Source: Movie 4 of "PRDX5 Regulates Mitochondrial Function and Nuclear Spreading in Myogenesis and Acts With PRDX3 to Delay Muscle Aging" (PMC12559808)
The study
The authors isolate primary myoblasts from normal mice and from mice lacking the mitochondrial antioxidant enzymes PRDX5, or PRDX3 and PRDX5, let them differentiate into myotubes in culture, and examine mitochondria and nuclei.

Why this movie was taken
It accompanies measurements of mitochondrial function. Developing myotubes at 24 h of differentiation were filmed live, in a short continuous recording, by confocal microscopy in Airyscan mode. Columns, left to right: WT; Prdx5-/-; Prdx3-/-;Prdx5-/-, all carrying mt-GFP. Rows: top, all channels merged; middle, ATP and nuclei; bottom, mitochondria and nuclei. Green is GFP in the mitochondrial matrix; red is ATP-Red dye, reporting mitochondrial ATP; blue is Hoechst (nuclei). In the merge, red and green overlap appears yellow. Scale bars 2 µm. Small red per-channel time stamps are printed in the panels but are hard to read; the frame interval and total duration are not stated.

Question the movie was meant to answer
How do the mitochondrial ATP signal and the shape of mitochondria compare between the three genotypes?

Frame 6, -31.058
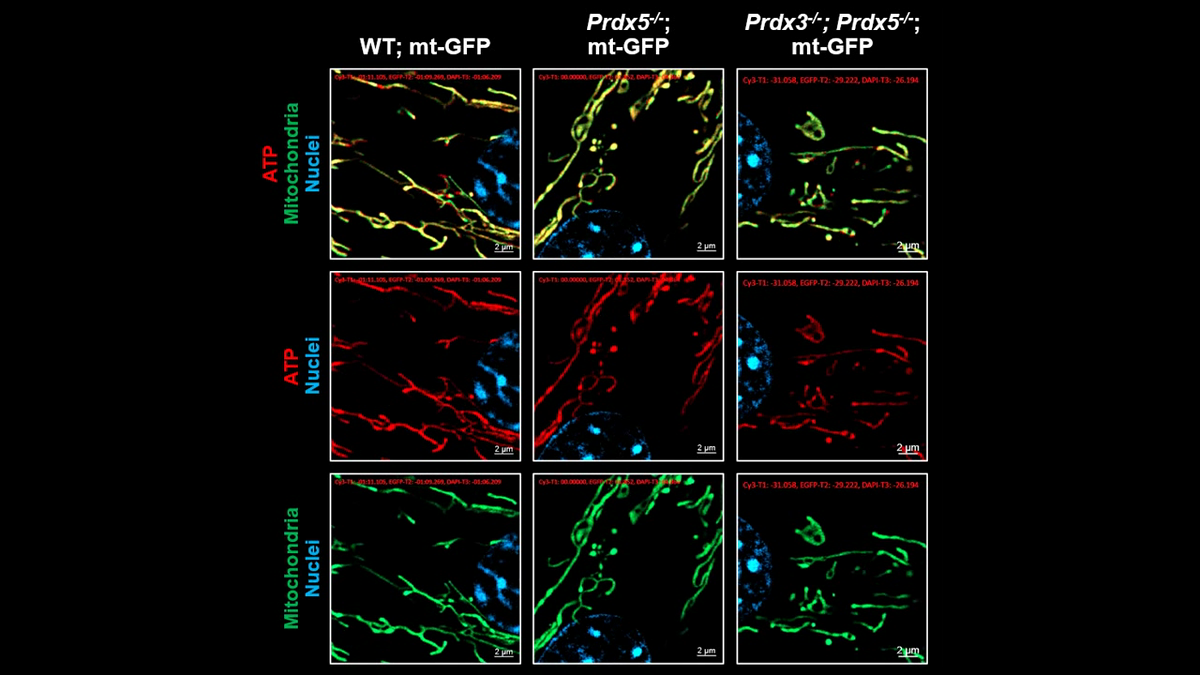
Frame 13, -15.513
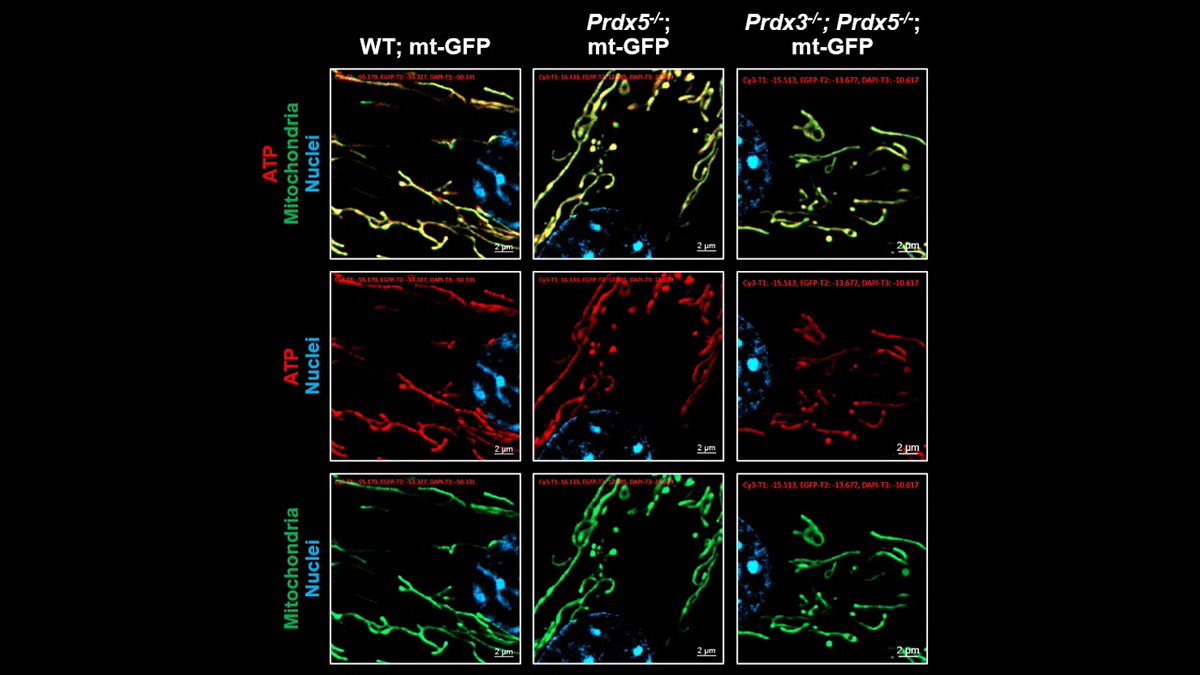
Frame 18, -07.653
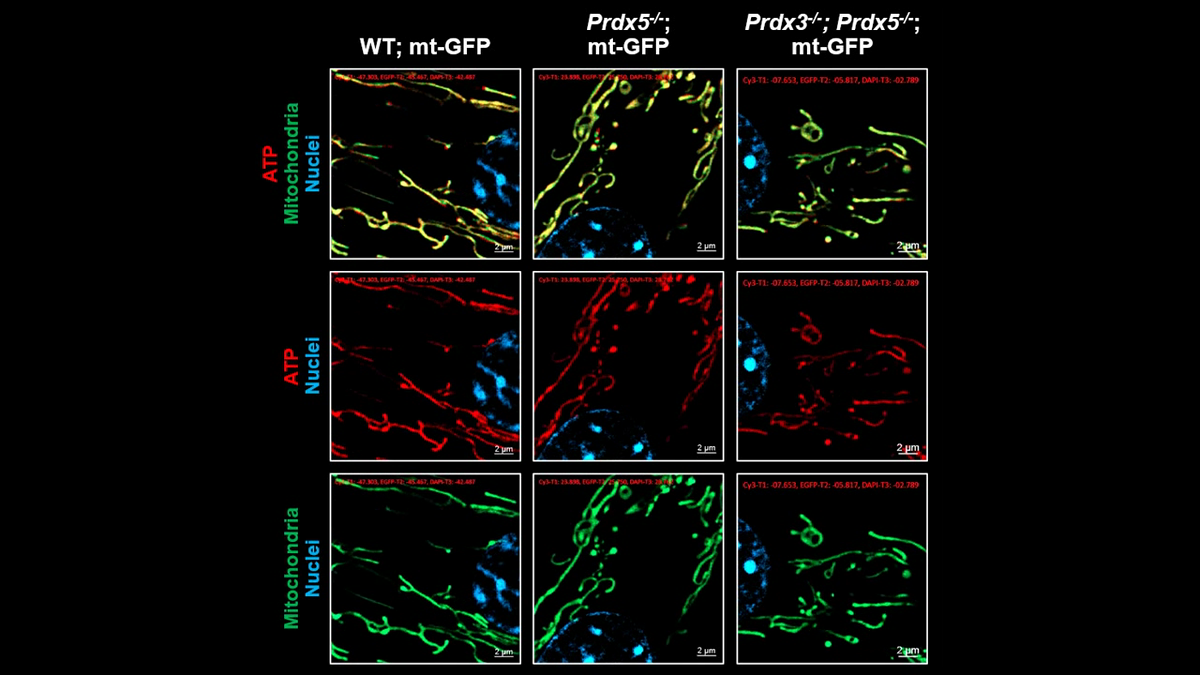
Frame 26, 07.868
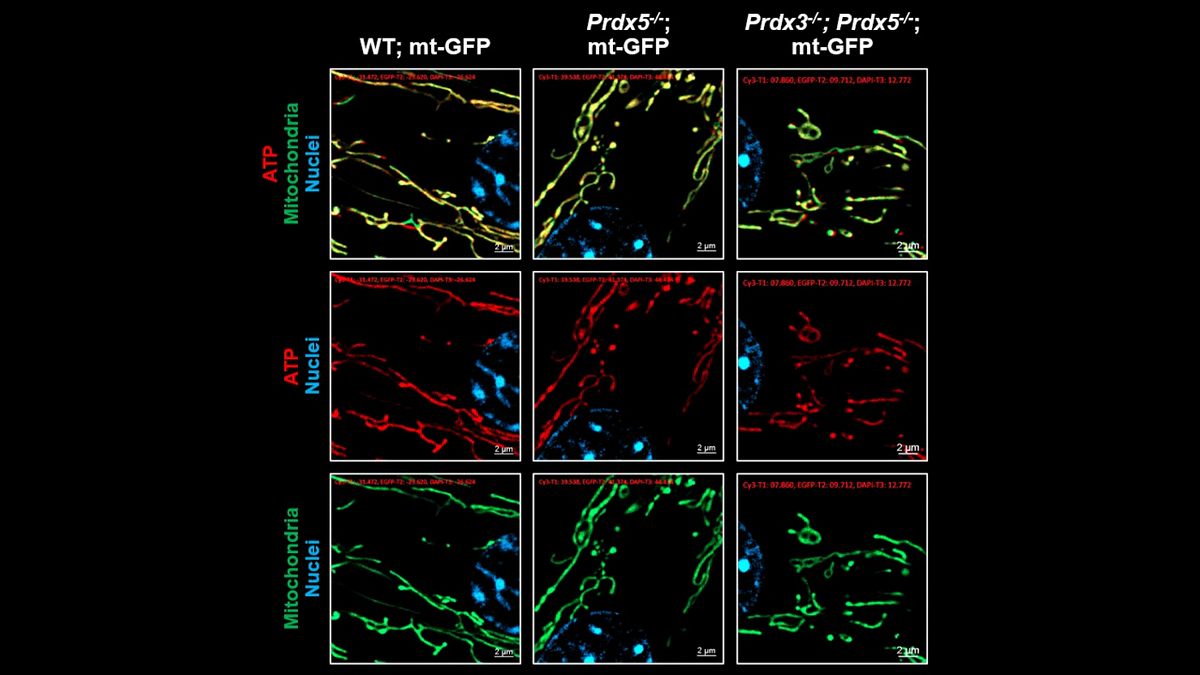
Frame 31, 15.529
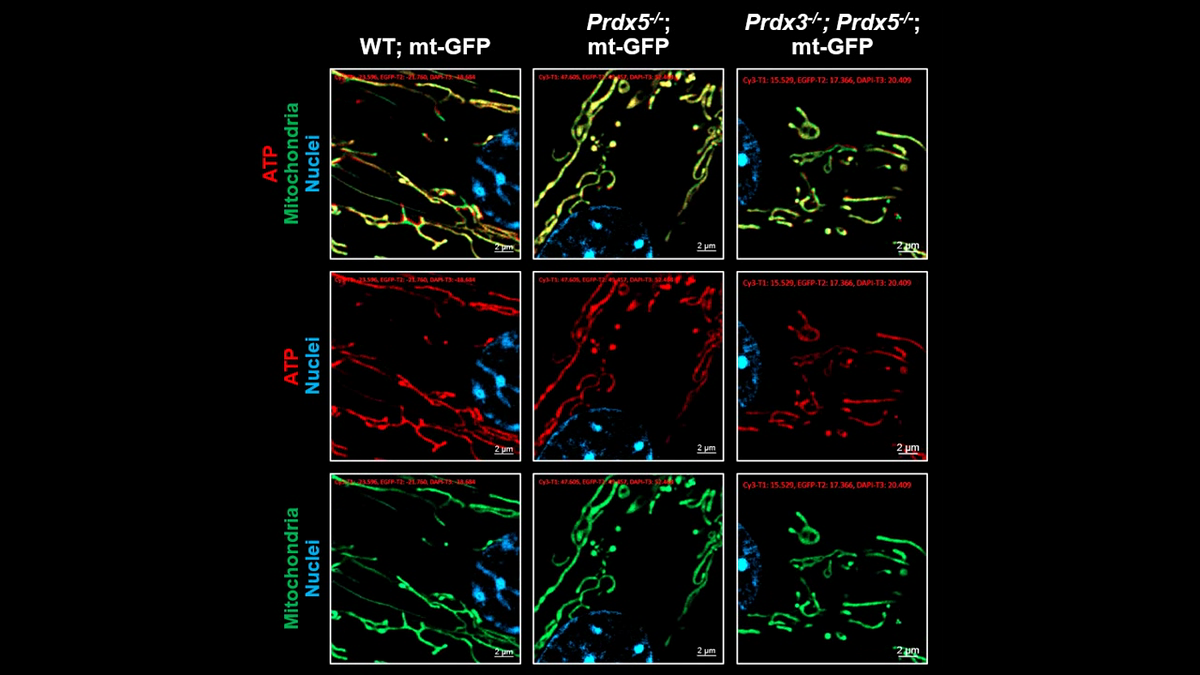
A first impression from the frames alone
One mitochondrial cluster passes repeatedly between closed and open outlines within 94 s. Seen: a small triangle of tubule opens into bent pieces (frame 13), draws into a knot (26), looks like an open ring (31), a triangle with a prong (40) and a ring with a prong (49), then flattens into a wedge within a long strand (57). Rings and donuts in stressed cells are usually scored in single images as a stable, damage-related shape. Here one curl changes class every 8 to 16 s while keeping both GFP and ATP-Red. Inference: much of the curled morphology may be a tubule folded under local pulling, so a still image would give a different shape score depending on the second it was taken. Whether the ring is closed by membrane fusion is not shown.

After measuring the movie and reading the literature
Mitochondrial loop shifts shape, partly leaving focus
In one cell lacking two antioxidant enzymes, one small mitochondrial loop about 1.5 µm wide looks closed, then broken, then closed again within about 94 seconds, once and not repeatedly, most likely because one side leaves the thin focal plane while a nearby hooked end moves.

The test this finding most needs, a volume image showing whether the ring is continuous, cannot be run on a single-plane movie. Whether anything pulls on the tubule is also untested: microtubules are not labelled here.

What is seen is one cluster in one Prdx3-/-;Prdx5-/- cell. The movie has 13 distinct time points about 7.8 s apart. In GFP and separately in ATP-Red the cluster goes from triangle to broken pieces, knot, open C, triangle with prong, ring with prong and wedge. But 'repeatedly' is too strong. An enclosure test finds the GFP outline clearly enclosed at 6 of 13 points (10 and 40-57), open at 3 (13-22) and ambiguous at 4: one clear excursion.

That excursion looks mostly like depth movement (inference). Between frames 10 and 13 the lower side falls from 130 to 32 grey levels, leaves a faint trace, and is at 227 by frame 26, while the right arm of the same cluster stays at 165-216. About a third of local GFP disappears and is not found within a 26 px radius, so the limb has not simply folded sideways. Against this, the faded limb does not broaden, and two neighbours dim by 20-30% at the same moment, so stretching of the tubule or a small local refocus may contribute. The second gap, between the hook's tip and the other arm, is about 3 px wide by eye, roughly 0.4 µm, and its depth fluctuates. Real in-plane movement is also present. Separate mitochondria crossing in projection are not excluded, especially at 44-57.

The first reader's practical warning is supported in a narrow sense: this cluster, and one small donut that fails the same test at 1 of 13 points, would be scored differently at different seconds. The teardrop loop stayed enclosed throughout, so not every ring behaves this way.

Nothing ties this to the mutation. Enclosed outlines that come and go also appear in the WT and Prdx5-/- cells, one cell each. The two other movies opened cannot test it.

The paper uses Movie 4 only for lower ATP and a fragmented appearance; Figs 3-6 and the supplement text do not treat rings. The nearest paper opened, PMC5762872, shows by volume EM that ring-like mitochondria may not be rings; PMC10008531 describes second-to-minute bending. What remains is a single modest example, useful as a caution.

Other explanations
1. Separate mitochondria crossing or sliding past one another (about 0.15 as main cause). For: separate blobs at left; long strands appear at 53-57; the prong's attachment seems to move between 44 and 49. Against: the arms keep recognisable shapes from 13 to 44. Not excluded and may combine with depth motion.
2. A real single closure by tip contact or fusion between 36 and 40 (about 0.08). For: GFP enclosed at 5 of 5 later points. Against: ATP-Red still has a weak gap at 40-44 (minimum 22-30), GFP still has gaps of 1.1-1.6 px at level 100 there, and 'joined' pieces at 26 and 36 make the gap measure unreliable.
3. Repeated membrane opening and resealing (under 0.03). Against: one clear excursion only, led by dimming of a different side.
4. Purely in-plane folding under local pulling, the first reader's reading (about 0.04). For: the hook swings and the outline is drawn into a wedge. Against: a third of local GFP is missing at frame 13. Microtubules and motors are not seen in this movie.
5. Acquisition effects: channels are about 1.8 s apart, so outlines differ in detail; panel translation is within about 1 px and saturation at most 2.6% of the box. Not sufficient alone.

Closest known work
Nearest: PMC5762872 (passages opened). In uncoupled MEFs and HeLa cells, mitochondria that look like rings by light microscopy were never true rings in volume EM but indented spheroids. Same: a ring outline in one plane does not establish a ring. Differs: drug-depolarised globular mitochondria. Left as new: only a one-object example, in a myotube, of a tubule loop whose outline changes class within seconds.
PMC10008531 (passages opened): Xenopus laevis melanophore mitochondria bend and change curvature over seconds to minutes; shape fluctuations depend on microtubules and F-actin; ringed forms are mentioned. Differs: measures curvature of elongated organelles, not open or closed outlines.
PMC10624822 (passages opened): cites Liu and Hajnoczky 2011 for stress donuts formed by auto- or inter-fusion and restored when stress is removed. Differs: recovery after stress removal, not outline changes in 94 s. The original was not available under the id I tried.

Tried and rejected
Fixed-threshold hole counts in a fixed box: threshold-sensitive and affected by neighbours; the teardrop was missed at frame 49 at level 40. Nearest-hole linking across genotypes: one cell each and overlapping tubules, so no genotype claim. Movie 5 linking: no validated positive case. Tip-to-arm distance: 5.0, 4.0, 7.1 px at frames 13-22 (level 60), but unusable later because the pieces join through the lower side. Limb-width test for blur: no broadening, which goes against a simple defocus picture, though processed Airyscan images may hide blur. ATP-Red enclosure fails on the teardrop and intermittently on the donut, so red alone is not evidence of opening. A first attempt at the width test returned no output.

